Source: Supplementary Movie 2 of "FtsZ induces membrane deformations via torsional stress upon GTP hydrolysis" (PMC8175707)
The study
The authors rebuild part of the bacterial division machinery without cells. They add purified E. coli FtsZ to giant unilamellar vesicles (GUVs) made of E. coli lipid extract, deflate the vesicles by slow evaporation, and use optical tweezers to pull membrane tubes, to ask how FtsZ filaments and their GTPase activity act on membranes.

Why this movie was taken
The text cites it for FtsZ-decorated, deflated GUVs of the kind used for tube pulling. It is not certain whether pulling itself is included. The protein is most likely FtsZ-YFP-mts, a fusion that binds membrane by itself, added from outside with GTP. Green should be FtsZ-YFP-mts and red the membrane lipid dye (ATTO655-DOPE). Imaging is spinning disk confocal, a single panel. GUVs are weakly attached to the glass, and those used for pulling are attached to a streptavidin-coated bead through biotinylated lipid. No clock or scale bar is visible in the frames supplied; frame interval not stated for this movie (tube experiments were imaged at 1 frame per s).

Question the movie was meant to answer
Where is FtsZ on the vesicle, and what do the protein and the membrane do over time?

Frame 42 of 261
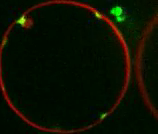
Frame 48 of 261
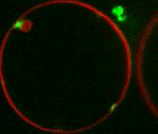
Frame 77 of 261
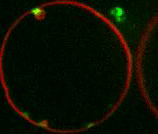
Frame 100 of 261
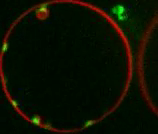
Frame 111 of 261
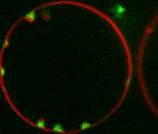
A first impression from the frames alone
FtsZ stays at the neck-like junction of a hollow inward body and largely avoids the body itself. Seen: at 42-105 and again at 186-201, a lipid-rimmed body carries FtsZ almost only on the side facing the parent bilayer. At 186 and 194 the dark lumen and the FtsZ bridge to the contour are both clear. The body swings around this junction while FtsZ stays there. Known: FtsZ filaments are curved and this fusion binds membrane directly. Inference: if protein is outside and the neck is open, the inner face of the bud should be accessible too, so its bareness suggests curvature or saddle-geometry preference, or a neck too narrow or crowded to admit filaments. A closed vesicle tethered by FtsZ would give the same picture.

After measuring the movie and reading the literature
FtsZ sits where a lipid ball meets wall
In one artificial vesicle, the bacterial division protein FtsZ gathered, in two stretches of the movie, where a small hollow lipid ball met the vesicle wall, while the ball carried no more FtsZ than ordinary bare wall; the same paper shows a similar arrangement turned inside out, so this is probably an inward bud with FtsZ at its neck.

What would decide the matter is missing: no recording tests whether the lipid body is joined to the wall, whether a neck is open, or what made it. The evidence is one large body on one vesicle.

Inside the upper left flank of the vesicle hangs a lipid body about a tenth of its diameter. I tracked it and measured green around it relative to the local wall. In frames 42-105 the wall-facing side was bright in 62 of 64 tracked frames, and in 186-201 in 16 of 16, while the far side stayed dim. Elsewhere on the contour the same test passes about 15% and 12% of the time. These frames are linked in time, so they amount to two episodes.

Other results cut against a permanent junction. Wall-side FtsZ was bright in only 10 of 29 frames before 42, 15 of 40 in 106-147 and 0 of 17 in 148-174, when the body lay deeper. My sampling ring falls short of the wall there, and the neck could be out of plane, but a single plane cannot show that. A second focus with its own lipid cap also separates from the body. The body and focus drift together (r = 0.96 and 0.88), but step-by-step agreement is modest (0.41 and 0.37), and the search window inflates both.

The body is hollow in the eight frames I measured, which were chosen for looking hollow. Its far side is no barer than ordinary wall: 25 against 27. FtsZ sits in discrete foci and most membrane is bare, so no curvature or narrow-neck barrier is needed.

An inward bud with FtsZ in its neck is the best reading, at about 65%; a separate internal vesicle remains at about 25%. Smaller capped foci on the lower wall look like earlier forms, by eye only. They also carry green on the opposite image side, which argues against a fixed colour offset.

The source paper describes inward cones for FtsZ added outside, and its Fig. 5e shows outward bulbs with FtsZ at the necks for enclosed FtsZ. The movie's body looks like that form reversed. An enclosed-liposome study with FtsA also reports FtsZ-coated necks, and another reports FtsZ-filled cones. I found no inward bulb with an FtsZ neck in what I read; Figs. 3, 4, S2, S3 and Movie 6 were not viewed. The four other movies opened cannot test repetition. What is left as new is the direction, in one body; that FtsZ causes it is untested.

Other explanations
(1) Separate internal vesicle lying against or near the wall: about 25%. For: frames 148-174, body deeper with no strong FtsZ in plane; no lipid continuity shown. Against: external FtsZ would have to hold it across the membrane; repeated return of a focus at the junction. (2) Another arrangement, such as an out-of-plane tube or aggregate: about 10%. (3) Within the bud reading, a deflation-made bud whose neck FtsZ later entered: cannot be separated from an FtsZ-made bud. (4) Chance overlap: rejected for 42-105 and 175-201 only. (5) Fixed colour offset: the upper body always has its wall to the upper left, so it alone cannot exclude an offset; lower-wall objects show green on the opposite, downward side, which argues against one. Frame lag between channels was not measured. (6) Bleed-through: the far rim, with similar lipid signal, stays near 25, so it cannot make the bright junction.

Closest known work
Nearest: PMC8175707 (opened, source), Fig. 5e: same protein, lipid bulb with FtsZ at the neck; FtsZ is inside and buds point outward. PMC7527988 (opened, passages): FtsA-FtsZ inside liposomes, vesicles tethered through FtsZ-coated necks. PMC7756778 (opened, passages): enclosed FtsZ in cone-like protrusions at low tension, curvature preference suggested. PMC5797765 (opened, review passages): tether side sets which side FtsZ constricts from. PMC4383033: search result only. Left as new: the inward direction with FtsZ added outside, in one body on one vesicle.

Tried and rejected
Chance overlap in the two windows. Exclusion from the body as a needed explanation (far side 25, contour 27). A focus present throughout: rejected, 15/40 and 0/17 in frames 106-174. Duplicated frames and heavy saturation. Protein side by background green: uninformative, 11 inside vs about 10 in most outside corners, so 'outside' rests on the methods. My first draft said green faces the wall whatever the position; withdrawn, since the body covers only one flank.

